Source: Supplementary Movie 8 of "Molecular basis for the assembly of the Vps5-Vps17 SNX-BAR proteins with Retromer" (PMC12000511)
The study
The authors examine how the yeast endosomal coat complex Retromer associates with the sorting nexins Vps5 and Vps17, using structural methods, binding assays, yeast cells and purified proteins on artificial membranes.

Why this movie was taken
It is a cell-free assay on supported membrane tubes, thin lipid tubes (containing 5% PI3P) formed on a coated coverslip, imaged by spinning-disc confocal microscopy. Purified S. cerevisiae proteins are added: 25 nM Retromer tagged with mClover (green) and 25 nM Vps17 with a quadruple mutant Vps5 (L121G/F122G/F161E/L196R), altered at sites predicted to contact Retromer. Supplementary Movie 7 is the wild-type Vps5 counterpart. Layout, as inferred from the frames: top, red channel, taken to be the fluorescent lipid of the tubes (exact dye not stated for this movie); middle, green channel; bottom, merge. The printed clock runs from 0 to 555 s, about 5 s per frame. Scale bar length not stated.

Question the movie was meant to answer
With this mutant Vps5, does the Retromer signal on the tubes change over time, how is it distributed, and does the lipid signal change?

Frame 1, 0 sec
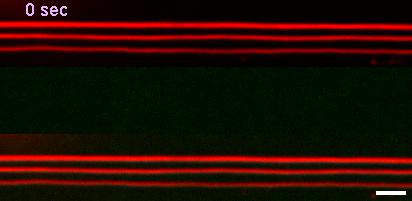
The system is a minimal endosomal coat rebuilt on naked membrane: lipid tubes containing PI3P, the lipid that marks endosomes, are exposed to purified yeast Retromer-mClover and Vps17 with a quadruple mutant of Vps5. From other work, Vps5 and Vps17 pair through their BAR domains into a curved dimer, their PX domains help them grip PI3P, and the dimer recruits Retromer, which has little membrane affinity of its own. Together they can oligomerise into a coat that constricts or stabilises the tubules carrying cargo out of endosomes. The Vps5 substitutions lie at predicted Retromer contacts, so the experiment asks whether Retromer can still be recruited and assembled when that interface is weakened. mClover reports Retromer only; the unlabelled sorting nexins could bind unseen.

At the start, the membrane appears uncoated by Retromer. Three tubes run unbroken, each with fairly even lipid signal along its length and no local dimming that would suggest constriction. They differ in brightness, probably because the brighter ones are wider and hold more membrane per unit length. The mClover channel shows only a weak diffuse haze, with no lines or spots matching the tubes, so any Retromer present is in solution or below detection on the membrane.

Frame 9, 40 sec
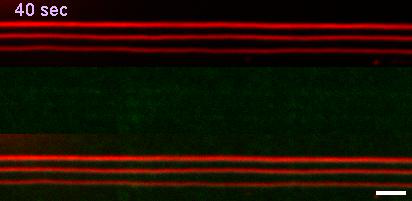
Retromer is beginning to reach the membrane, but only weakly. The mClover haze rises gradually, and by 40 s it is no longer featureless: very faint streaks follow all three tubes, strongest on the brightest. A slightly brighter patch on the dimmest tube belongs to a wider zone of raised signal that has been building since about 20 s across the tubes and the gaps between them, so it is not good evidence of a local cluster. The general rise may be protein still mixing into the chamber.

The mutations have therefore not abolished recruitment outright. Residual Vps5 contacts, or contacts through wild-type Vps17, could hold some Retromer on the tube.

The membrane shows no local response. The lipid signal falls along all three tubes, by nearly a fifth on the two dimmer ones, without any site dimming more than its neighbours. The fall is already slowing by 40 s. Such a uniform change is not how patchy coat-driven constriction would look; bleaching or settling focus could cause it, and the lipid signal alone cannot tell these from an even slight thinning of the whole tube.

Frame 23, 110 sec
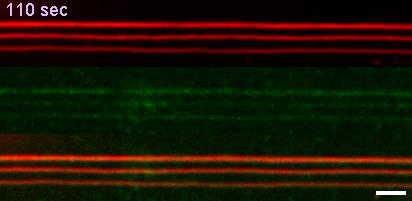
Retromer is now binding the tubes. Between about 50 and 65 s mClover resolves into a line along the brightest tube, and by 85-110 s weaker lines are clear on the other two. Bleed-through from the lipid dye cannot explain this, because the tubes were there from the start and their signal has not risen. The mutant Vps5 therefore still permits recruitment, probably through residual contacts or Vps17, though direct Retromer-membrane binding cannot be excluded.

The brightest tube carries about twice as much Retromer as either of the others, probably because it offers more PI3P-containing surface per unit length. Surface is not the whole story, since the dimmest tube holds about as much as the middle one despite having a third less lipid; narrower, more curved membrane may bind somewhat better. The signal is thin and uneven but extended, building gradually at many sites rather than spreading from one nucleus. The brighter zone still spans all three tubes and the space between them, so part of it is uneven background.

The early fall in lipid signal has almost stopped since 40 s, which is odd for steady bleaching, so settling focus is as likely a cause. The tubes stay continuous and nearly even, so no constricting coat is evident; at most, Retromer on the brightest tube is slightly stronger where lipid is a little weaker.

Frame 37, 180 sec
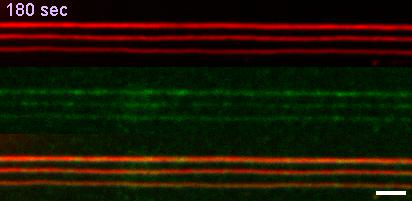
Retromer keeps accumulating on all three tubes, rising by about 40-50% since 110 s but at a slowing rate, and it is becoming unevenly placed. From about 135 s brighter spots punctuate the line on the brightest tube. Their brightness flickers from frame to frame, yet many stay at the same places for tens of seconds, so beneath the noise there is a persistent pattern of Retromer-rich and Retromer-poor membrane. None clearly grows outward along the tube, as a self-propagating coat domain would be expected to do.

The membrane is starting to show the same pattern. Between about 145 and 180 s the lipid signal at several sites on the brightest and middle tubes falls roughly 10% below its earlier level while neighbouring stretches hold theirs, and Retromer is stronger where lipid is weaker. Bleed-through or focus would brighten or dim both signals together, so slight local narrowing is the better reading. Lipid signal scales with tube radius in this kind of assay (PMC13043683).

The sites could be small sorting nexin lattices that bend the membrane and hold Retromer, or slightly narrower stretches that attract both. Sorting nexins can self-associate and deform membrane without Retromer, although this is known mainly at higher concentrations (PMC13043683). The dimming is gentle and no tube is sharply pinched, so a dense coat has not formed. The dimmest tube shows little of this pattern.

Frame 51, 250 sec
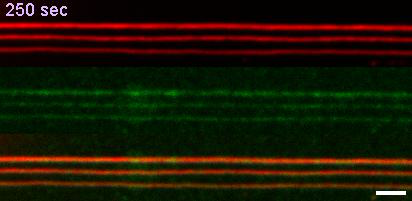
Retromer is still gaining, though more slowly: the mClover lines brighten by roughly a sixth to a fifth between 180 and 250 s, beyond their frame-to-frame flicker, and are levelling off.

The clearest change is local. On the brightest tube, within the zone of raised background, Retromer at one site climbs by about two thirds between 210 and 250 s, while the neighbouring middle tube in the same zone does not brighten. The lipid beneath this site falls by about a tenth over the same interval. A steady background could produce neither change, so a small Retromer-rich patch has probably assembled on membrane that narrowed with it. The other main site, just outside the raised background, also becomes stronger, and its lipid lies clearly below that of its neighbours. More sites on the brightest and middle tubes deepen in the same way.

These patches stay short, and their lipid signal falls only about 10-20% below its early level. They therefore look like weakly constricting assemblies. Sorting nexins, which are unlabelled, may supply most of the bending, with Retromer joining through residual contacts; the reverse order, in which narrowed membrane captures both, cannot be excluded. The tubes remain continuous.

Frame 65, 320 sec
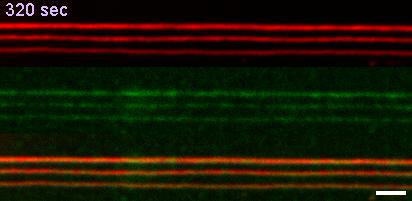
Retromer has reached a plateau on all three tubes, with the mClover lines changing by no more than flicker between 250 and 320 s. The plateau could mean that complexes arrive as often as they leave, or that the available sorting nexin sites are filled; the movie does not measure exchange. In intact SNX-BAR-Retromer coats, sorting nexins exchange little with the solution (PMC13043683), so steady turnover should not be assumed.

The two main enriched sites on the brightest tube hold their positions. The one outside the raised background flickers in brightness, and neither advances steadily along the tube. A further site near one end of the visible stretch gains Retromer relative to its flanks while its lipid falls by several per cent, so new small patches are still forming.

The membrane goes on changing although total Retromer does not. The lipid along the brightest and middle tubes becomes more uneven, with weaker stretches under Retromer-rich sites and some intervening stretches regaining or gaining lipid. This suggests that membrane is being redistributed from slightly constricted to unconstricted stretches, probably by sorting nexins that could be bound more extensively than Retromer. The narrowing remains gentle and no tube breaks.

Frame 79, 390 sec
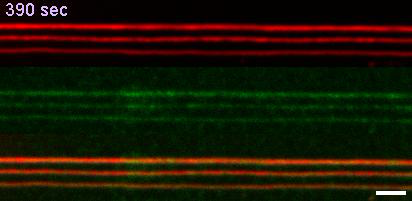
Retromer stays at its plateau, with no net gain beyond flicker on any tube, while the membrane beneath it continues to be remodelled slowly. No dense Retromer domain appears. The altered Vps5 contacts probably hold Retromer too weakly or too sparsely to drive full coat assembly.

The enriched site just outside the raised background on the brightest tube stays put, clear at 345-365 s, softer at 380 s and visible again at 390 s. The middle tube has similar recurring patches that vary in brightness but do not advance, and they lie over dimmer lipid. Local retention is therefore not unique to one tube.

Further along the brightest tube, a stretch of dimmer lipid deepens and widens between about 355 and 390 s, from roughly half to about one scale-bar length, partly by joining dim membrane beside it. Retromer on it does not increase at the same time. Narrowing can therefore proceed without a matching gain in Retromer, which points towards the unlabelled sorting nexins. On the middle tube some stretches between the dim sites become brighter, as expected if lipid is pushed out of narrowed membrane into its neighbours. The constriction is still partial and the tubes remain continuous.

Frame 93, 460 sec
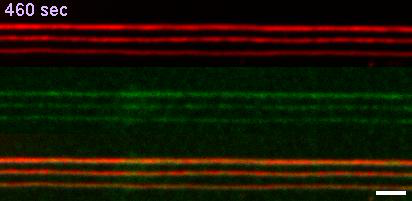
Retromer remains at its plateau from 390 to 460 s, with no sign of a switch to dense coat growth. The diffuse signal around the tubes also persists. If part of it is soluble Retromer, protein supply is probably not what holds binding down; weak retention on the membrane is the likelier limit.

The pattern along the tubes is now very stable. On the brightest tube a modest enriched site well away from the others is seen repeatedly from about 410 s and stands out at 460 s, while the site in the raised background forms a longer, uneven stretch. The middle tube keeps its small patches at the same places. Neither tube shows an advancing front, so these look like fixed local assemblies or fixed capture sites.

The lipid pattern is equally stable and slightly stronger than before: Retromer-rich sites on the brightest and middle tubes sit over weaker lipid, and the stretches between them stay bright. The membrane is therefore mildly constricted in many short segments, without sharp pinching. The dimmest tube shows much less of this, perhaps because it was narrow already.

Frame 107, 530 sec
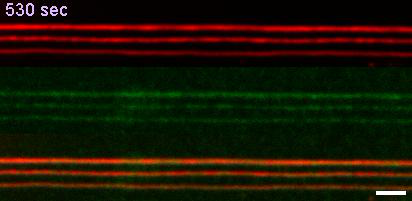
Retromer forms no growing dense coat even after almost nine minutes with the mutant Vps5. The mClover lines persist on all three tubes but have begun to weaken slightly, by about 6% since 460 s, which is small but more than averaged flicker. Bleaching of Retromer that stays bound, slow loss from the membrane, or a small focus change could each cause this.

The enriched sites remain where they were. The spot that stood out on the brightest tube at 460 s is weaker but still a little above its surroundings, and the site beside the raised background is clear at 485, 505 and 530 s, ending at about the same place each time. Retromer is therefore retained in fixed segments without recruiting neighbours beyond their edges.

The lipid unevenness on the brightest and middle tubes is now about three times what it was in the first minute and still creeping up. It cannot be a fixed difference in tube width, because it developed during the recording and at the same sites as the Retromer. Mild, local constriction is the better explanation, probably by sorting nexin assemblies that the weakened Retromer contacts fail to reinforce. The tubes stay continuous.

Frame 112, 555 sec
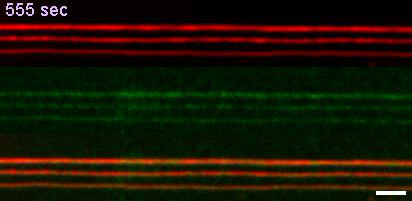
Retromer ends the recording still spread thinly along all three tubes, with small enriched segments and no advancing dense domain. The slow weakening of the mClover lines continues, leaving them roughly a tenth below their earlier plateau. Bleaching or gradual loss could explain it. The mutant Vps5 mixture thus allows recruitment, but not dense coat growth, within about nine minutes.

The recurring site on the brightest tube softens at 545 s and is clear again at 550-555 s without lengthening, as expected for Retromer held in a fixed segment and seen through noise.

The lipid stays continuous and keeps its pattern. The more strongly dimmed sites end about 15-25% below their lipid level of the second minute, while stretches between them have kept or gained signal, and on the brightest and middle tubes Retromer is stronger at the dim places. Local, partial constriction is therefore likely. Which comes first remains uncertain: sorting nexins may bend the membrane and retain Retromer, or Retromer may help them through its residual contacts. No sharply pinched segment has formed, which is consistent with weakened Vps5 contacts denying the sorting nexins the extra bonds that Retromer normally adds to their lattice (PMC13043683).

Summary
The assay rebuilds part of an endosomal coat: from other work, Vps5-Vps17 dimers grip PI3P membrane and recruit Retromer, which adds bonds and driving force to their lattice so that it can constrict tubes (PMC13043683). Here Vps5 is altered where it should contact Retromer, and mClover reports Retromer only. At 0 s the lipid tubes carry no detectable Retromer. Faint streaks appear by about 40 s, a line resolves on the brightest tube at 50-65 s, and all three tubes are clearly labelled by 85-110 s. Binding strengthens until about 250 s, holds a plateau, then slips by roughly a tenth after about 450 s. From about 135 s Retromer becomes persistently uneven, and from 145-180 s the lipid of the two brighter tubes begins to dim at many of the same sites. One small patch gains about two thirds in Retromer between 210 and 250 s as its lipid falls. The lipid pattern deepens to the end, so the tubes are probably mildly constricted in many short segments, but no dense, sharply pinched coat forms.

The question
Yes, Retromer signal on the tubes changes: absent at 0 s, weak lines at 110 s, plateau from about 250 s, slightly lower at 555 s. It is spread along all three tubes, strongest on the brightest, with short enriched segments that mostly stay in place. The lipid signal changes in two ways. It falls by about 15-18% in the first 40 s and then only slowly, which focus or bleaching could explain; the wild-type movie lacks this early fall. It also becomes patchy on the brightest and middle tubes, with unevenness rising from about 3% to 10%, and the more strongly dimmed sites lose 15-25% while neighbouring stretches keep or gain signal.

In the wild-type movie, discrete domains appear between about 180 and 390 s, several lengthen, and they reach roughly three times the Retromer signal of the tube beside them over lipid reduced to about half. Here the main Retromer-rich sites on the brightest tube reach at most about twice their flanks, with lipid still at about three quarters or more. Uncoated wild-type tube is not obviously richer in Retromer than these mutant tubes. In this pair of movies the mutations therefore impair dense coat formation more than initial recruitment, though brightness is not calibrated between them and one field each cannot give effect sizes.

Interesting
Narrowing without a dense Retromer coat: lipid and Retromer vary in opposite directions along the same tube, but not between neighbouring tubes, which argues against bleed-through, focus or background. One stretch widened and dimmed at 355-390 s without gaining Retromer. Sorting nexins alone may do much of the bending; in Supplementary Movie 6, tubes given 100 nM sorting nexins with a peptide but no Retromer listed also become beaded. Confidence is moderate for mild constriction and low for its cause. Labelled sorting nexins plus protein-free and no-Retromer controls at 25 nM would test it.

Cause or consequence: Retromer might be drawn to narrowed membrane, or help to narrow it. The two signals change too nearly together here to order them. Faster imaging of both proteins with calibrated tube radius would help.

Residual binding: Retromer still reaches tubes despite four substitutions, then plateaus. Remaining Vps5 contacts, Vps17 or direct lipid binding could hold it, and the plateau may reflect exchange or filled sites. Confidence in binding is high, in mechanism low. Leaving out each sorting nexin, mutating Vps17 contacts, and photobleaching recovery would separate these.

